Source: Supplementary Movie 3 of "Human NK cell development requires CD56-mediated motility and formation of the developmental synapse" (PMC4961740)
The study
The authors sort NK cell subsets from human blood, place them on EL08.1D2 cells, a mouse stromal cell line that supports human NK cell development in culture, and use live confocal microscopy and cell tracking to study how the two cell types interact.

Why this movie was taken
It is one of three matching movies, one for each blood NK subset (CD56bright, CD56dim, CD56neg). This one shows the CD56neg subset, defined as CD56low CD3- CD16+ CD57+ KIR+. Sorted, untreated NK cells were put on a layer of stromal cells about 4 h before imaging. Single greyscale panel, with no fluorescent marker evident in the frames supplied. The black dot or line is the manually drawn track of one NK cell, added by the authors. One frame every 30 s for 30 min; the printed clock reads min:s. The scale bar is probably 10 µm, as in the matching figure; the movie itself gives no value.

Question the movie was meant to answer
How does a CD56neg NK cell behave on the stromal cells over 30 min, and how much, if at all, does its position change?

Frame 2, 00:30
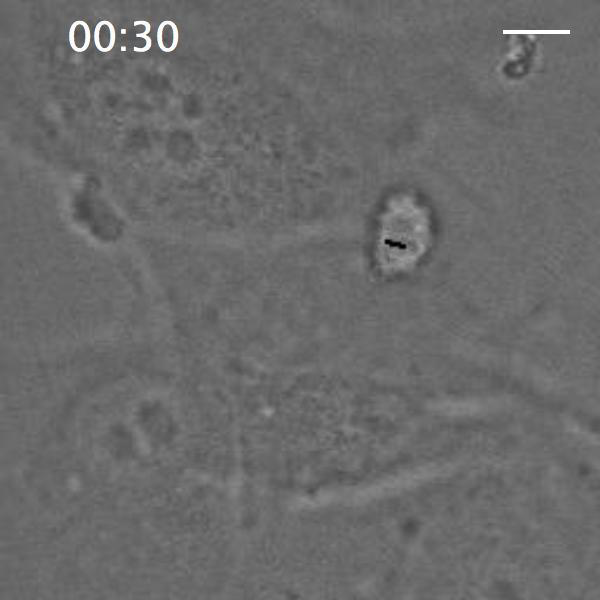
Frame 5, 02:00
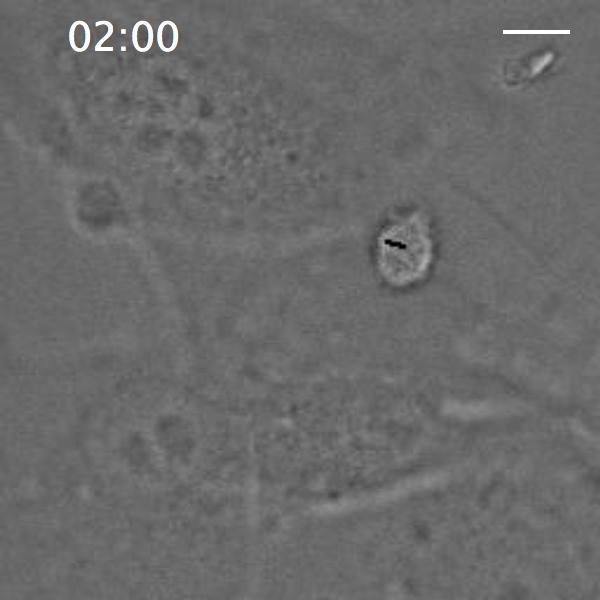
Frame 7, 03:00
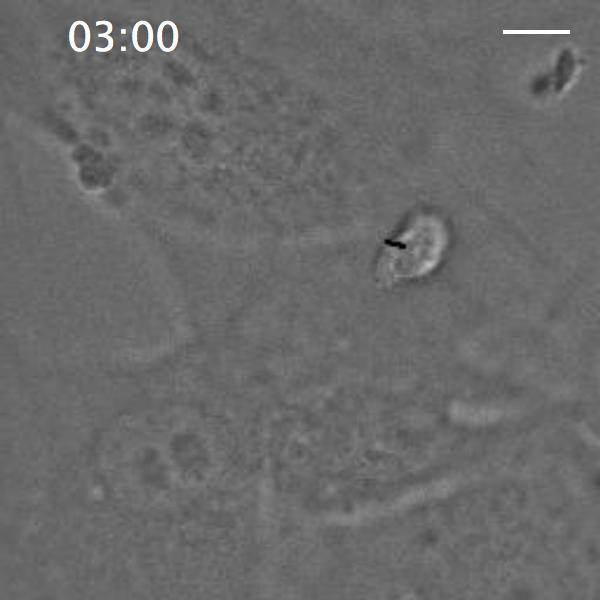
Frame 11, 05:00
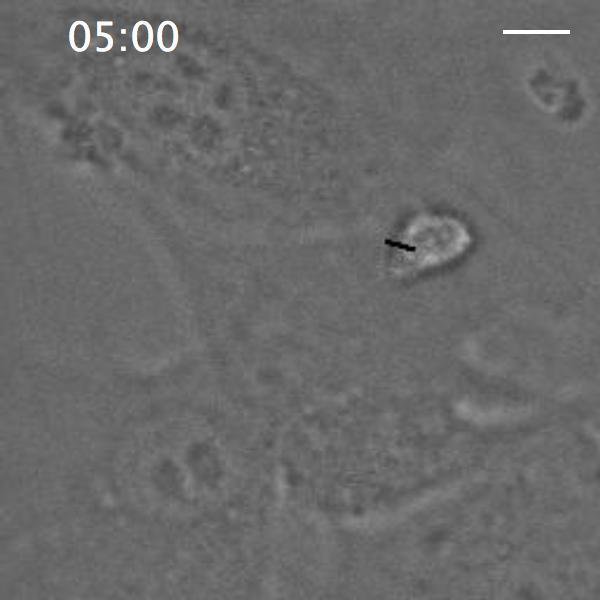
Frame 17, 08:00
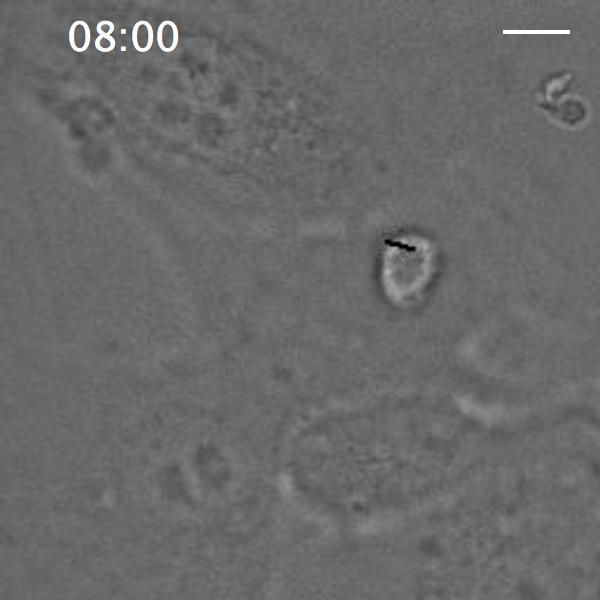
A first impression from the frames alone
A dark granular clump moves quickly along the stromal edge and turns into a pale, rounded body. The notes do not mention this structure. Frames: a dark clump several µm across sits at the stromal corner. Between about 02:30 and 04:00 it shifts by roughly 8-10 µm (presumed scale) along the edge, while the upper stromal nucleoli move only about 2-3 µm. At 04:00-06:00 it looks like a cluster of small round vesicles. By 08:30 and later (for example 22:00-23:00) it is a smoother, ring-like oval. Inference: it could be a stromal corner losing its grip and bunching its membrane, with blebs or macropinosomes. It could also be a second small cell or an apoptotic body carried or crawling along the edge. The shift falls in the 00:00-08:00 window when the two stromal nuclei move apart, so it may mark release of a contact between stromal cells.

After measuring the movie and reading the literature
Snap of stromal sheet carries a blebbing body
In one event in one movie, a small body that keeps changing shape on the corner of a supporting cell shifts about 7 µm in one minute, just as two neighbouring cell nuclei spring apart; what let go, and what the body is, remain untested.

The reader saw a dark clump on a stromal edge jump and then turn pale and round. The jump is real, the one-way change of form is not, and the cause is only inferred. Everything here rests on one event in one movie.

Seen: between 02:30 and 03:30 the clump moves 9 µm on screen, about 7 µm relative to the nearest nucleoli, most of it in one 30 s step. In the same steps the upper and lower stromal nuclei separate from 304 to 335 px, 4.6 µm on the presumed scale, after a small step at 01:30-02:00. Both changes decay over roughly 1 min, which 30 s sampling barely resolves. Stage drift and a registration band exist but cannot alter the distance between cells.

Inferred: tension in the stromal layer was suddenly released, and the recoiling edge carried the clump. By eye the kinked border moves up and smooths together with it, but I did not measure the border, and no calls remain. Several results limit this reading. The clump moves four times as far as the upper nucleoli. Most of the lower field hardly moves. The nuclei go on creeping apart, to 363 px by frame 43. Nothing marks the substrate, so failure of a cell-cell contact and of an edge adhesion cannot be told apart.

The clump is already lobed in frame 1, so the snap did not create it. It alternates between round and lobed outlines by eye while slowly losing contrast. Its frame-to-frame correlation is 0.66 on average before the snap and 0.58 after (5 and 11 pairs), against about 0.9 for nucleoli; a modest rise in activity after the snap is thus possible. Its turnover resembles the NK cell's. A dying or blebbing small cell and a stromal bleb both remain open without labels.

Of two other movies measured, none shows a comparable spread of motion: peaks are 5.5 and 3.7 px, against 10.2 here. The CD56bright peak was not inspected, and NK92 was measured for half its length.

In the passages read, the paper reports neither recoil nor body; Fig. 1a shows the late pale oval unlabelled. Methods use stromal cells as fiducials, and here two of them move relative to each other, a small caution for tracks spanning the snap. Sudden lamellar recoil after tension build-up and abrupt passive tail retraction are known. What is left is one further instance with an unidentified passenger.

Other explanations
1. Corner loses its grip and bunches its membrane into the clump. For: it sits at the kink, and turnover is slightly faster after the snap (mean correlation 0.58 against 0.66). Against: already present and lobed in frame 1. As origin of the clump about 10%; the snap increasing its activity is not excluded.
2. Cell crawling along the edge. For: shape turnover like the NK cell (0.64; NK 0.61; nucleoli 0.90), and it moves more than the nucleoli. Against: it jumps only in the interval when the nuclei separate. About 10% for the fast shift. A living cell riding the edge is not excluded.
3. Drift or registration. For: black band in frame 9, large early x drift. Against: it cannot change nuclear separation. Under 3%.
4. Focus or height. May explain part of the paling; nucleoli contrast is steady. Does not explain the shift.
5. Macropinosomes. Lobes come and go within 30 s and project over the cell-free side by eye, which favours blebs; no uptake test. About 10%.

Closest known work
Nearest, opened in passages: PMC4398973. Colliding Drosophila hemocytes build up lamellar tension and retract suddenly and synchronously; laser cuts give exponential recoil; it cites sudden lamellar recoil in chick heart fibroblasts. Same: abrupt separation and decaying recoil. Differs: cell type, collision setting, seconds time scale, measured tension, no blebbing body.
PMC10881163 (opened in passages): fibroblast tails retract abruptly, often passively, after adhesions release. Same: abrupt passive retraction. Differs: keratinocyte Cdc42 study.
PMC8087448 (abstract only): apoptotic contraction and blebbing need ROCK1 cleavage. PMC5454083 (abstract only): blebs lasting at least 90 min after GnRH in gonadotrope cells; by inference, long blebbing need not mean death. No EL08.1D2 recoil paper in one search.
Left as new: only this instance in EL08.1D2 stroma with an unidentified blebbing passenger.

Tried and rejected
Template tracking of the clump failed (correlation down to 0.42); a dark-weighted centroid was used, which jitters when the clump is faint. Two templates on the upper cell differ late in x (31 and 49 px at the end), so late x values are not relied on. Debris tracking jumped to the NK cell; those numbers in a check are discarded. First strain script gave no output; a faster one worked. Global phase correlation disagreed with block matching and was dropped because the clock and track are fixed. My earlier wording that shape turnover was the same before and after the snap is withdrawn: it is slightly faster after.

